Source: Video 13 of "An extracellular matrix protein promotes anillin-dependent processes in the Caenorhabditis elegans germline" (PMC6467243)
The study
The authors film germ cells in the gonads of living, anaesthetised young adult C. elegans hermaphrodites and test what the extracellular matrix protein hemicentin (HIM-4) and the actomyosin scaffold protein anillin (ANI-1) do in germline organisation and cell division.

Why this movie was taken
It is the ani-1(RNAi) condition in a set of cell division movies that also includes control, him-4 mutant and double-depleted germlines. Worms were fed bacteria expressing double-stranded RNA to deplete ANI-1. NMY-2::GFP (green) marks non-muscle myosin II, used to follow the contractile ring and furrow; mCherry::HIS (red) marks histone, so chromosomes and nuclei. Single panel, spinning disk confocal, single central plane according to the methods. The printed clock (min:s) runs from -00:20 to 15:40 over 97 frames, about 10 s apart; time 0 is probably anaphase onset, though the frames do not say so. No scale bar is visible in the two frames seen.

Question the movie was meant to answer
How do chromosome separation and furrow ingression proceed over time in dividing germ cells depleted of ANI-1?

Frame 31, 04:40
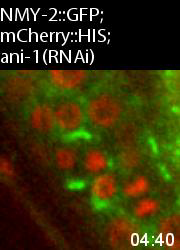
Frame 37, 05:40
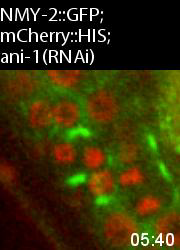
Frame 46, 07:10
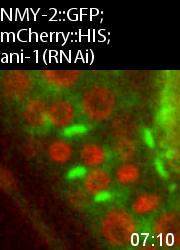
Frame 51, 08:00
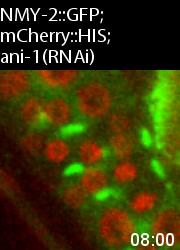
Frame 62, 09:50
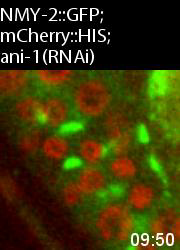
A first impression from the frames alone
Two neighbouring nuclei move together until they touch, while an NMY-2 focus appears between them and then fades. Seen: the two small nuclei are clearly separate at 00:50 and are abutting or overlapping by about 07:50, staying so to the end. A compact signal, positive in both channels where it overlaps the nuclei, is visible at their contact by about 07:10, is clearest from 07:50 to 10:10, and is faint or gone by 12:00. The notes do not mention it. Known: anillin-family and ring defects can give multinucleate germline compartments when a furrow or bridge is unstable. Inference: these could be daughters of an earlier division whose bridge or partial furrow is being lost, bringing two nuclei into one compartment. If so, the slow furrows in this movie may also be at risk of later regression. Overlap in depth, or a normal persisting bridge passing through the plane, would look similar.

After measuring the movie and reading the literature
Two nuclei draw together beside a brief myosin spot
In one anillin-depleted worm gonad, two neighbouring small nuclei move from clearly separate to overlapping while a myosin spot appears at their contact for about four minutes, but this one-plane film without a membrane marker cannot show whether the two share one cell.

The tests that would decide this, a membrane marker and depth, cannot be run on this movie. What follows is one pair in one animal.

The observation holds. Two small nuclei beside the filmed division go from 32 px to 21 px apart while their radii stay near 12 px, ending at 0.88 of the sum of their radii; 0 of 9 other measured pairs come below 1.25. A further pair at lower left, of unknown status, does overlap at 0.83. A myosin (NMY-2) spot at the contact rises from 66 to 167 grey levels, lasts about four minutes above half height and returns to baseline. It is green only; the first reader's signal in both channels is nuclear rim beside green.

Whether two nuclei came to share a cell cannot be told. The best positive control is the authors' membrane-marked him-4 movie: in the one cell I followed, the membrane disappears first and the nuclei then draw together, over about an hour. In our pair the midline already has less myosin, relative to the nuclei, than four pairs from different cells, before the spot appears (17 against 25-44 levels). Both facts would fit a compartment that was already open. But the pair lies at the dim edge of the gonad, and its approach is far quicker. Midline myosin is not lower after the spot, which goes against the spot marking the loss of a partition.

The ordinary alternative is nearly as likely. The gonad is drifting, nuclei leave and enter the plane, and nuclei of different cells also move closer (d2-e1, by 14.8 px). Brief myosin spots are common: the same search finds 8 in this movie and 3, 4 and 17 in the three comparison movies, controls included. Crowding in depth plus a passing myosin structure would look the same.

My first comparison of neighbouring pairs was wrongly positioned; I repeated it and withdraw two statements that depended on it (replaced by 40).

The source paper already shows binucleate germ cells after ani-1(RNAi) in stills (Fig. 1G,I) and their formation on film in him-4(RNAi) (Fig. 2A). Elsewhere, wild-type binucleate germ cells are attributed to fusion of postmitotic cells, outside the mitotic zone. What would be left as new is the myosin spot as a stage of partition loss, at about one in seven. The suggestion that the slow furrows here may later regress is untested: the filmed one closes and stays bright to the last frame. The z-stacks mentioned in the Methods may settle it.

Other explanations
(1) Separate cells, crowded and partly overlapping in depth, with an ordinary NMY-2 structure crossing or brightening in the plane (about 40%). FOR: the tissue drifts 41-52 px left and 35-37 px up; an upper-left nucleus dims from 109 to about 80 by frames 17-21; a lower-left one brightens from 64 to 130 (position assumed to drift with the pair); an earlier spot falls from 196 to about 100-110; nuclei of different cells (d2-e1) also approach, by 14.8 px; a faint green line is present between the nuclei as the spot fades. AGAINST: 0 of 9 other pairs overlap, and the near-contact pair from two divisions in V12 stays at 1.09-1.29, never below 1; constant radii make tilt alone unlikely. (2) A bridge or midbody ring left from a recent division of these as sisters (about 10%). FOR: both nuclei are small and alike. AGAINST: green is at baseline for the first six minutes, and the filmed division's ring instead stays bright. (3) Other, including a dying cell (about 5%): no condensed nucleus seen. Bleed-through, saturation and noise are rejected.

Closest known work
Nearest is the source paper PMC6467243 (opened): static binucleate germ cells in ani-1(RNAi), and live membrane loss with nuclei coming together in him-4(RNAi). Left as new: only a live approach in ani-1(RNAi) with a brief NMY-2 spot, and without a membrane marker. PMC6053125 (opened): wild-type binucleate germ cells, argued from EdU (15 of 17 with one labelled nucleus) to come from fusion of postmitotic cells; found in or proximal to the transition zone, none in the mitotic zone; differs because this field has dividing cells. PMC10112912 (opened at search words): CAP-1 depletion gives multinucleate germ cells. PMC8339912, PMC6056237, PMC11376560, PMC4632044: listings only, not opened.

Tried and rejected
WITHDRAWN: the pair distances in a check and the non-L-R profiles in a check used seeds about 16 px too high, and were repeated with checked overlays in a check. The repeat reversed two statements in my first draft: 'low' and 'e1' do not approach (34.2 to 38.0 px by frame 82), and pairs from different cells do show raised midline green (d2-low 78.7, not 50.5). The 'low' disc is lost by frame 97. Contact as proof of sharing: not accepted, depth unknown. Red body, bleed-through, saturation, repeated frames: rejected. Not possible here: a membrane test, a z-test, or parentage. Not run: a count of how often such spots lie between closing nuclei in controls.

